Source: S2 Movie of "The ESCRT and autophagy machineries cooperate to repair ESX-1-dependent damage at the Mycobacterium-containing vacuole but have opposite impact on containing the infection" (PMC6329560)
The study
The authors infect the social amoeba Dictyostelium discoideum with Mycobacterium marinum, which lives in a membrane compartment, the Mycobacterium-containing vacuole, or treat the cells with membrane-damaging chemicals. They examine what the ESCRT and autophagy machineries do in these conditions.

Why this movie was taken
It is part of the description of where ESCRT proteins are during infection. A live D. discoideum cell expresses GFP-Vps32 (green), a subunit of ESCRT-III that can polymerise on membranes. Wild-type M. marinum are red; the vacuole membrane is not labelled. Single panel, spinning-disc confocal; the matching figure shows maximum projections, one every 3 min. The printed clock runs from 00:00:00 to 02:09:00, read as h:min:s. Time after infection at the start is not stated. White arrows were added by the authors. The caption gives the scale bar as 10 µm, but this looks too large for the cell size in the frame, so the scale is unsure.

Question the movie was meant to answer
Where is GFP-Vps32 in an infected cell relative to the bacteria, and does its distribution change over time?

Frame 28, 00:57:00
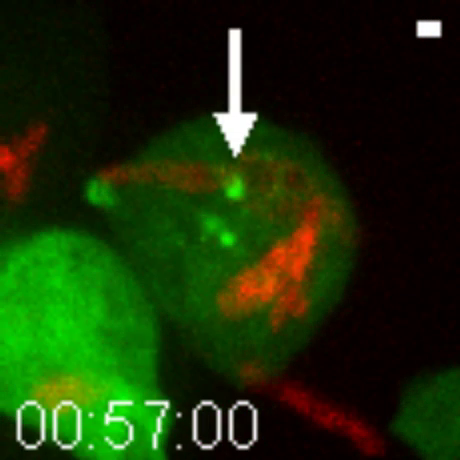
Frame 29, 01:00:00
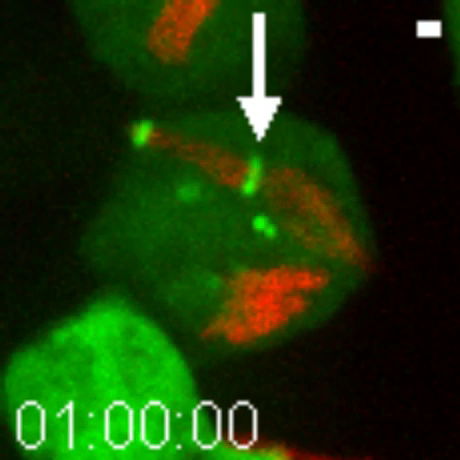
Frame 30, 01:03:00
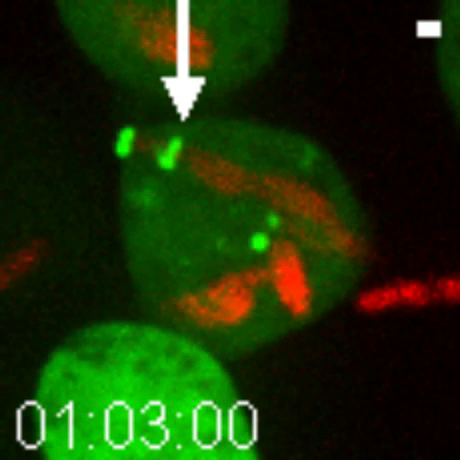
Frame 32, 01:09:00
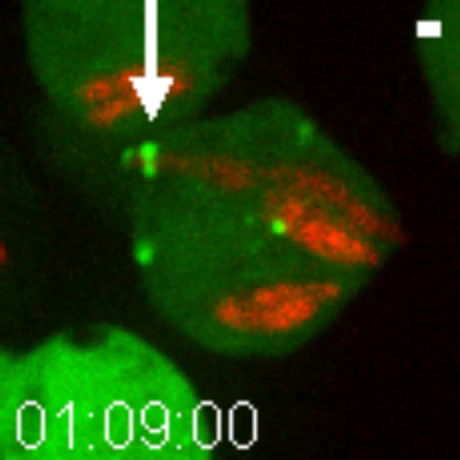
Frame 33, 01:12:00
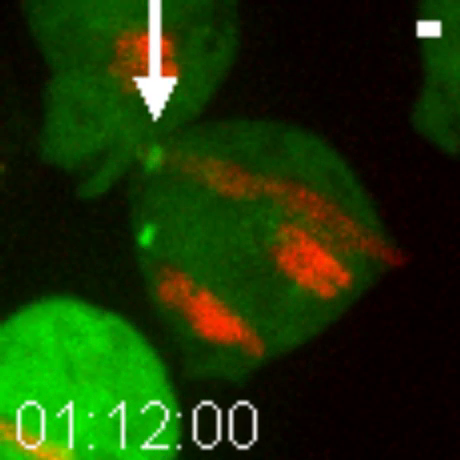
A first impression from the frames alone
Collars appear twice to travel outward along the same type of rod and disperse soon after reaching the end. At 01:00 a transverse Vps32 bar sits at the inner end of the outer rod. At 01:03 it lies most of the way to the outer pole while the rod's inner end has barely moved, and by 01:06 it nearly meets the outer cup; both are almost gone by 01:12. A ring at the inner end at 00:12 similarly lies near the outer tip at 00:21 and is barely visible at 00:24. Both displacements go the same way, from cell centre to cell edge. Inference: the collar may mark the rim of vacuole membrane peeling off the rod, which would make ESCRT-III a moving front rather than a plug. Two events at 3-min sampling cannot exclude loss at one place and assembly at another.

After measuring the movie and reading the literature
Repair-protein collars slide along bacteria, not always outward
In one infected amoeba, collars of a membrane-repair protein appear to move along a bacterium toward the cell edge (one clear and one weak case), as the authors already report, but other patches of the same protein in that cell move inward or stay put.

The tests that would decide this claim cannot be run here: no membrane label, no photoconversion, and 3-min sampling. The direction test that could be run went partly against it.

When Mycobacterium marinum damages its vacuole in Dictyostelium, the ESCRT-III subunit Vps32 gathers around it. The first reader saw two collars travel outward along a rod, disperse at the end, and perhaps mark membrane peeling off.

In one cell I followed five Vps32 structures, chosen by eye. Three moved outward: a clear collar, a weak ring and a spot. One cluster moved inward, from near the right pole to the junction of the rods, between about 00:45 and 00:54, just where the clear collar starts (identity inferred). One collar stayed at the junction for about 30 min. Outward travel is not a rule.

The clear case is real as a displacement. Between 00:57 and 01:12 the collar went from 139 to 12 px from the outer tip while the junction and rod length hardly changed. Drift cannot give this. Most of it falls in one 3-min gap, very roughly 2.8 µm. Similar bar shape and signal before and after favour one object, but the outer cup brightened at the same time, so local assembly is also active.

The first event is weaker: the ring seen at the tip at 00:21 is about six times dimmer than the one at the inner end, and faint Vps32 already flanked the outer half. Replacement is at least as likely as travel.

Dispersal holds for 1 of 2 events. In the clear case the tip is dim only at 01:12, probably because it left the imaged depth, then recovers; the pole stays bright until 01:39 and weaker later.

The change of position is seen. That one object moved is inferred. The cause is untested: a peeling rim, a collar on intact membrane and serial assembly all remain possible, and the inward and parked structures make a one-way rim less likely. S3, the only other movie of infected GFP-Vps32 cells, has 9-min steps and cannot test it.

The source paper already says rings slide along the bacterial compartment, prints the first event in Fig 2E and marks both with arrows. Figs 1 and 3 and S2 Fig show ruptured or indented vacuoles but no moving collar. A later paper describes relocalising Vps32. What remains new is small: measured positions, persistence at the pole and mixed direction, in one cell.

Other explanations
1. Loss at one place and assembly at another: about 35% event 2, about 55% event 1. FOR: 3-min sampling; the paper reports direct assembly on the compartment membrane. AGAINST: matched shape and signal and onward progress in event 2.
2. Bacterium sliding through a fixed collar, or cell drift: under 10% for event 2. Junction and rod length hold while the collar moves.
3. Collar round an intact or narrowed vacuole, not a rim: about 35%. FOR: in S3 at 00:27 Vps32 sits at a constriction of an AmtA-labelled vacuole. AGAINST: one frame, another cell.
4. Plasma-membrane repair or ejection at the outer pole, for the lasting polar structure only: about 15%. FOR: red protrudes past it at 01:18-01:24; a review places ESCRT proteins at the distal pole during ejection. AGAINST: no actin or membrane marker, no exit seen.
5. Focus or projection: likely for the 01:12 dip, not for the change of position.

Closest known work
Nearest: PMC6329560 (source, opened): same movie and the same sliding rings. Left as new: only the measured position along the rod, persistence at the pole, and that direction is mixed.
PMC13712727 (passages opened): live Vps32 and Atg8 at 5-min steps around M. marinum; ESCRT 'persisted and relocalized'; sliding collars not found in the passages read.
PMC11552500 (review, passages opened): ESCRT patches or rings on the vacuole, ESCRT at ejection; no motion in those passages.
PMC10181826 (passages opened): TrafE and Vps32 recruitment; no sliding in those passages.
PMC6282207 (passages opened): ESCRT on M. tuberculosis phagosomes; no sliding in those passages.
PMC10844605 (passages opened): Shigella vacuole remnants pulled off by dynein; real unpeeling, no ESCRT rim in those passages.

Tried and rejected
Always-outward motion: rejected, 3 of 5 structures outward, 1 inward, 1 parked. Dispersal of event 2 on arrival: rejected. Cell-mask reference frame: failed, mask merged with bright neighbours, so junction and rod tip were used. S3 as a repeat: too coarse. Repeated frames: none after the title. Path positions where a bright second bacterium overlies the rod (frames 37-42) are approximate.

